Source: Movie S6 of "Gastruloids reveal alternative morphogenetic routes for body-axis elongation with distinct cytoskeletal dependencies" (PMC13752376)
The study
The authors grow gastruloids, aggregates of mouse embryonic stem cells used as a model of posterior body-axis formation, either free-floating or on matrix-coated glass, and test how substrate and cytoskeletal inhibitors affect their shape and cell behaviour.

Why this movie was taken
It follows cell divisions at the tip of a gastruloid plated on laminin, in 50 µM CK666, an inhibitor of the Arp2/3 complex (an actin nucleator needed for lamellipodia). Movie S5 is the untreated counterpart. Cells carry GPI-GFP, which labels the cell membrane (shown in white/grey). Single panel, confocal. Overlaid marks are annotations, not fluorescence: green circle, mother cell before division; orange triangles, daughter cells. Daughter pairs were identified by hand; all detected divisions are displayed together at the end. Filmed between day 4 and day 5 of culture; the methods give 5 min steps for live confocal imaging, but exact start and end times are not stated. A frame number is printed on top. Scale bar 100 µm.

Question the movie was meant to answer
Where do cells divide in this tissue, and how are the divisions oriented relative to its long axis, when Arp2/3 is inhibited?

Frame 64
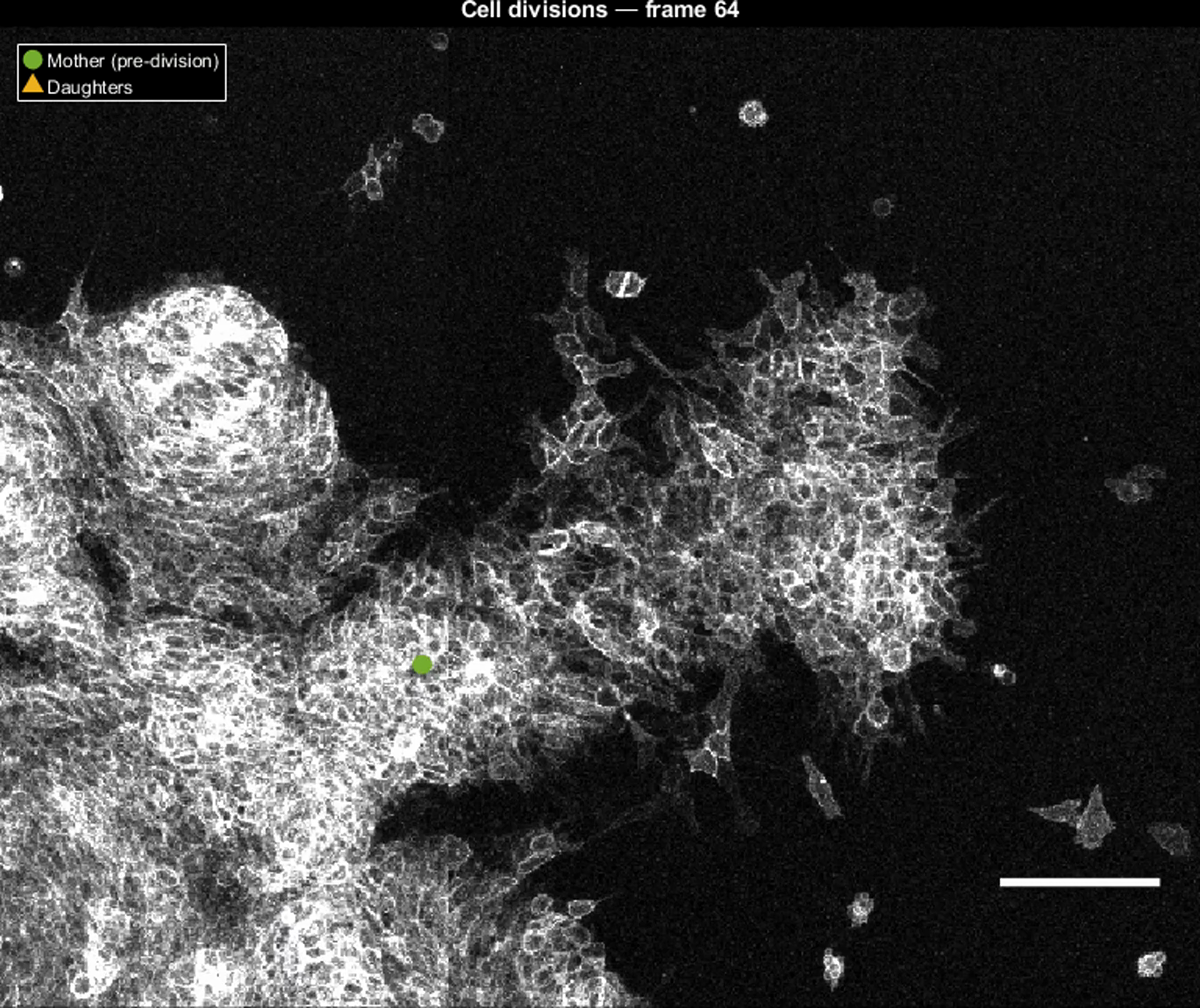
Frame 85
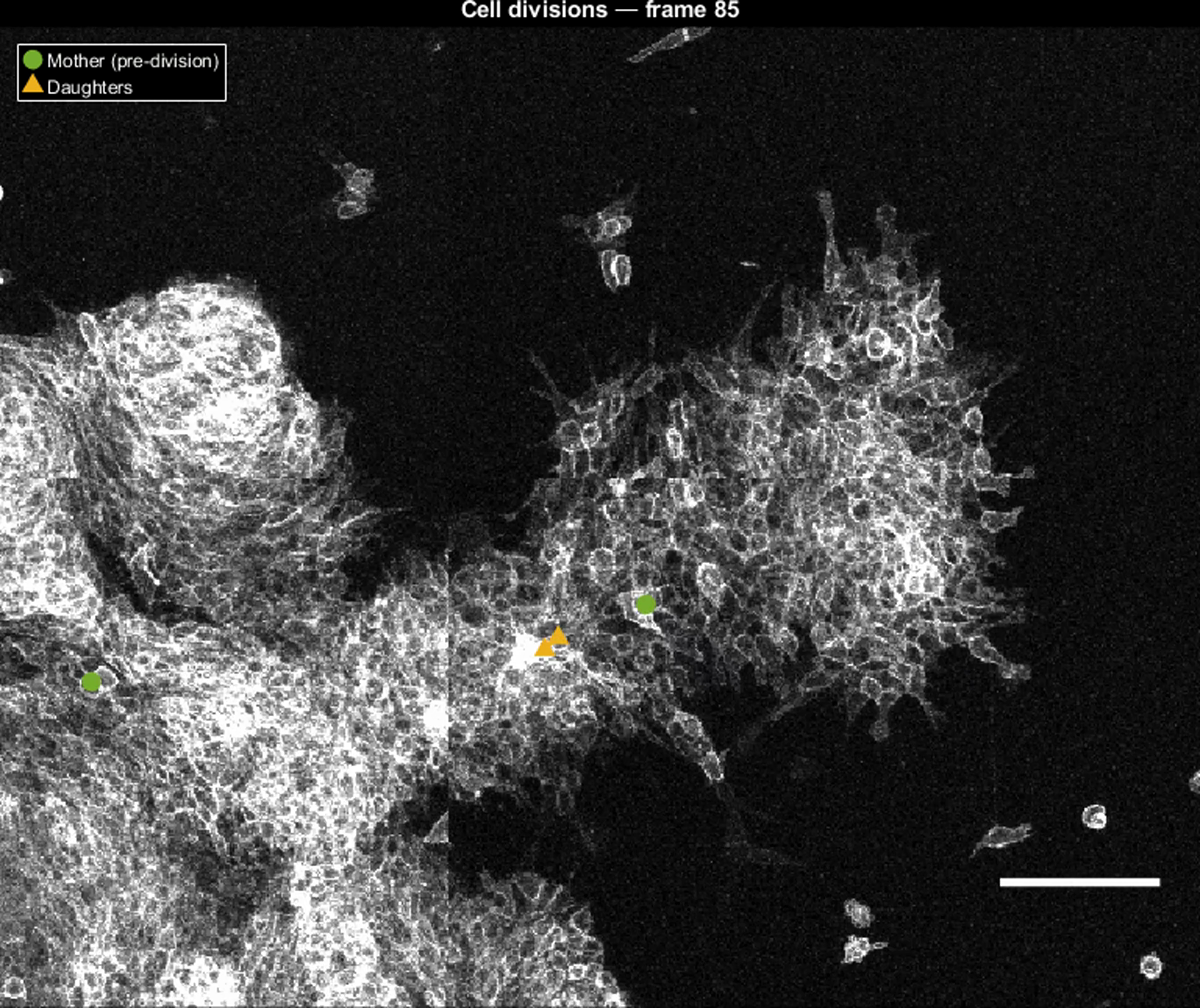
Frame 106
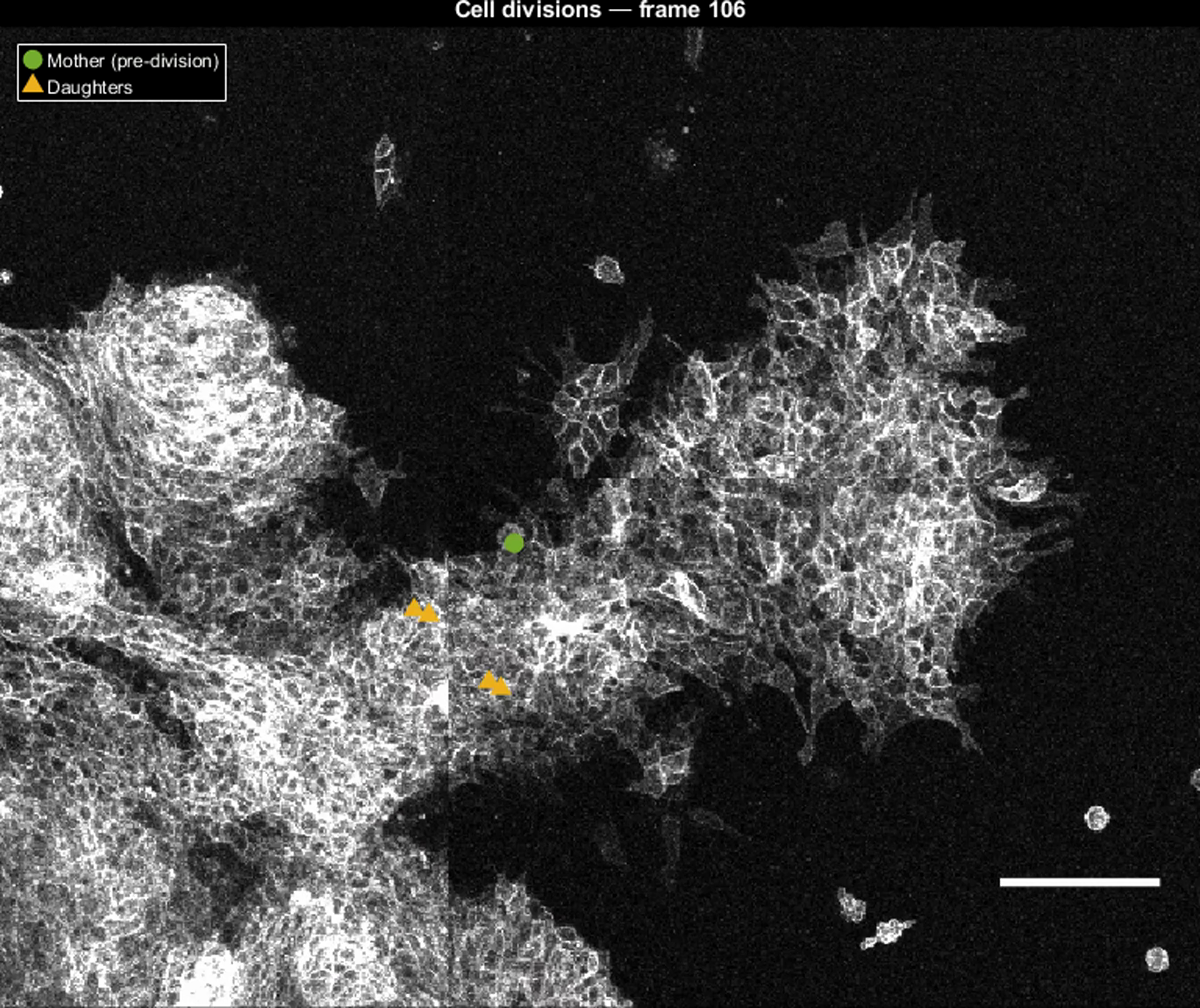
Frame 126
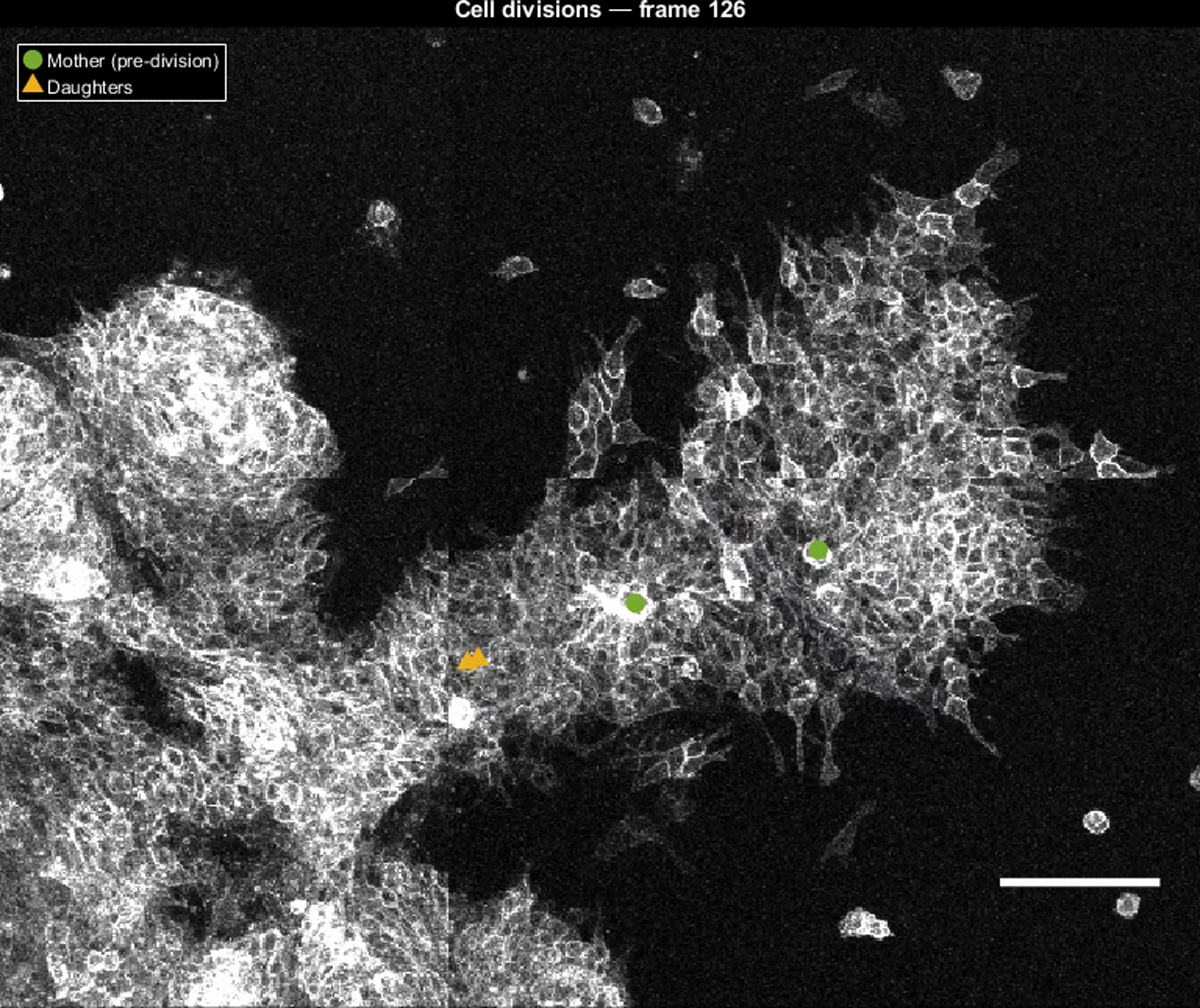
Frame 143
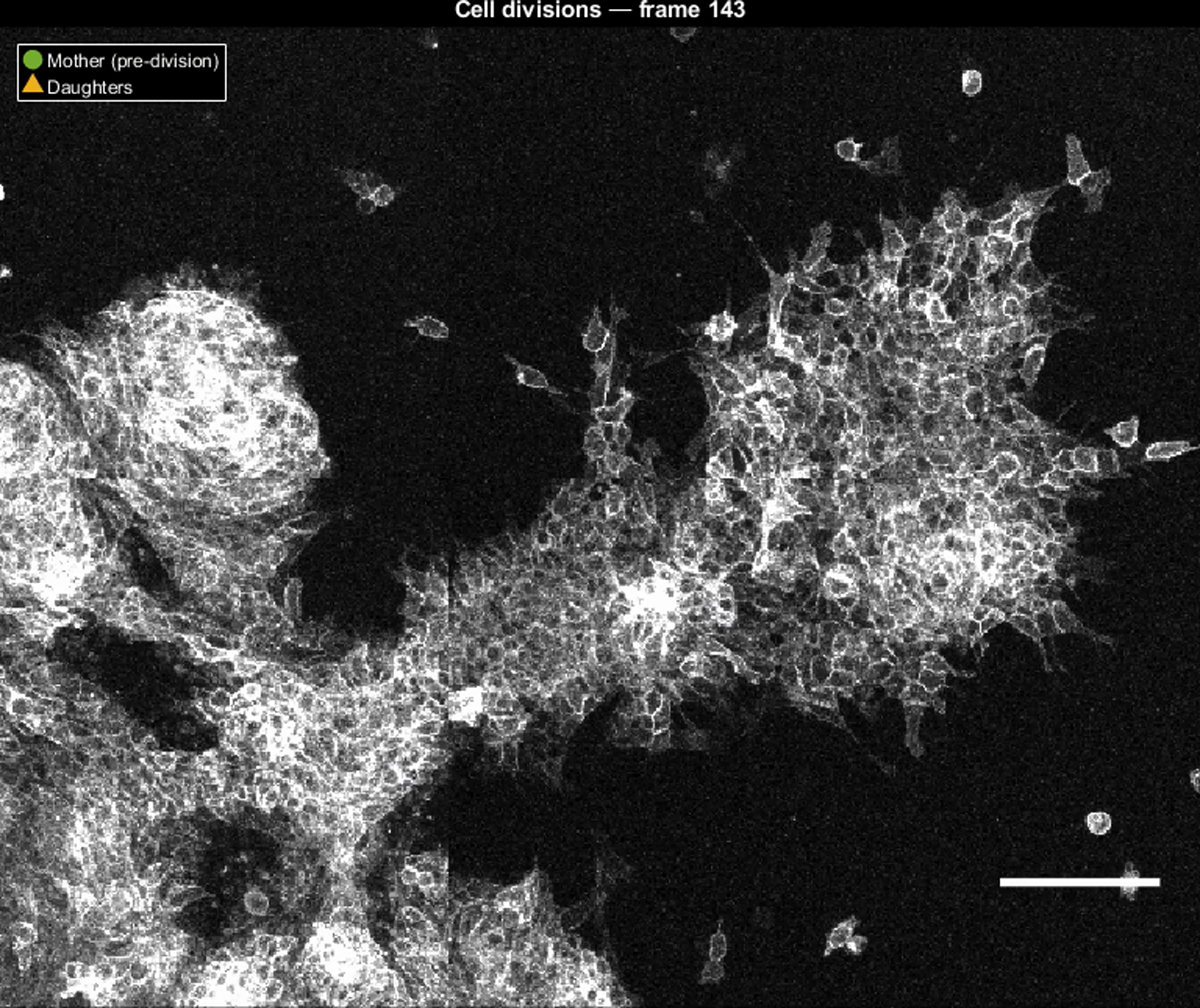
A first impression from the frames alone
A radial, lumen-like focus forms in the neck, persists and elongates along the axis with Arp2/3 inhibited. Seen: neck membranes start to converge near frames 64-73. A saturated centre with radiating cell outlines is clear by frames 82-97. It stays one coherent object for the rest of the movie, moves with the neck, and changes from a roughly round star to a streak along the tip axis by frames 154-168. Known: epithelial and neural rosettes gather apical membrane at a point or a line. Inference: membrane-rich apical surfaces may converge into a small lumen that opens along the axis, a neural-tube-like or gut-tube-like step that would not need branched actin. The untreated movie is noted to have a midline lumen-like line, so this may be a shorter or delayed version. A pile of overlapping or dying cells could look alike.

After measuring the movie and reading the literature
Star-shaped cell cluster grows inside gastruloid stalk
In the one drug-treated mouse gastruloid filmed, cells in the stalk of an outgrowth gather around a bright, membrane-rich point that lasts over eight hours and grows, possibly an epithelial rosette, although no cavity is visible and no marker was tested; one of two untreated gastruloids shows a longer, clearer bright line in its stalk.

The tests that would settle this finding cannot be run on these movies: polarity and death markers, z-stacks, and a second CK666-treated gastruloid. What follows concerns one focus in one treated specimen.

The paper presents streams growing from laminin-plated gastruloids as collective migration of posterior mesoderm. In the CK666 movie, something that looks epithelial also appears inside the stalk. By frame 61 a bright point is visible in the neck, and by frames 73-100 outlines fan out from a saturated centre. It moves outward with the stalk and is still there at frame 166, nearly nine hours later at five minutes per frame. Its bright area roughly doubles, though focus drift could contribute.

Several measurements cut the first description down. Radial order is positive in nine of nine sampled frames from 73 to 105, but only four reach p<0.05, and it is gone after about frame 130. The change from star to streak is uneven: longer at frames 105-133, round again at 137-149, a streak near the stalk axis at 153-165. No cavity is seen; the centre is clipped at display white, so a slit would be hidden.

An epithelial rosette is the best reading, at about 55%. In untreated S5, bright patches in the stalk join into a sharp midline line that appears to open late. Hand-marked divisions lie near the moving focus more often than when their times are shuffled: 12 of 53 against 6.2 within 60 px (p=0.0035). Within 30 px, however, the excess is not significant (5 against 2.9, p=0.14), and the test was chosen afterwards. Supplementary Fig. S13D shows E-cadherin along stalks of one untreated gastruloid. A crowded mound bright through overlap is the main rival.

Movie S3 is the same gastruloid transposed (correlation 0.95-0.96), so there is no replicate. The midline line occurs in one of two untreated movies; S2 lacks it, and none was noticed with SMIFH2. A drug effect, or independence from Arp2/3, cannot be claimed.

The text I read does not describe the structure, but Fig. S11B shows it, uncommented, as a dark spot in the stalk. Rosettes that gain lumens elongated along the body axis are known in mouse axial mesoderm (PMC10247533), and E-cadherin islands forming endoderm are known in gastruloids (PMC9033300). What remains new is a similar-looking focus in one CK666-treated laminin stalk. Staining for ZO-1, podocalyxin, FOXA2, SOX2 and cleaved caspase-3 on z-stacks of several stalks, with and without CK666, would decide it.

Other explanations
1) A mound or fold of crowded cells, bright through overlap, with no polarised centre: about 27%. For: lobes in S2 and S3 also have bright centres; saturation; radial order lost late. Against: outlines converge on a small centre at frames 82-100.
2) A pile of dying or extruded cells: about 10%. For: a compact bright ball at the stalk base. Against: that ball stays small and round in frames 124-166 while the focus grows, has radiating neighbours and has divisions near it. No caspase data.
3) Tile seams, focus drift or display scaling alone: about 4%. A seam lies close, but the focus moves away from it with the tissue and looks the same in S3, which has its seams placed differently. S3 is the same specimen, so this rules out rendering, not focus drift; the growth in bright area may be partly drift.
4) A transient rosette from cell rearrangement: about 4%; it lasts over 8 h.

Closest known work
Nearest, PMC10247533 (opened): mouse axial mesoderm cells assemble rosettes with central junctional and apical polarity, which gain lumens; larger lumens are tunnel-like and often elongated along the anterior-posterior axis. Same: focus, growth, axial elongation. Differs: embryo, markers and lumens shown. Left as new: only that a similar-looking focus occurs in the stalk of one laminin gastruloid in CK666.
PMC9033300 (opened): E-cadherin islands in free-floating gastruloids flow to the tip and form endoderm. Same: epithelial cells among T/Bra cells. Differs: free-floating; the passages read show no such rosette.
Abstracts only: PMC9753465, PMC7593581, PMC11469962, PMC12717004: mESC apical initiation sites, neural rosettes, neural tubes in human embryo models.
Six searches found no paper on rosettes in laminin gastruloids under CK666.

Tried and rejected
S3 as a replicate: same specimen. A steady star-to-streak change: shape fluctuates. Lasting radial order: lost after about frame 130. The boundary-normal metric failed its positive control (1 of 4 S5 frames at p<0.05), so its nulls were set aside. Division enrichment at 30 px: not significant (p=0.14). Threshold-170 segmentation merged the focus with the body early. One script returned nothing and was rerun. A drug effect on line length: n=1 each, and S2 untreated lacks the line.

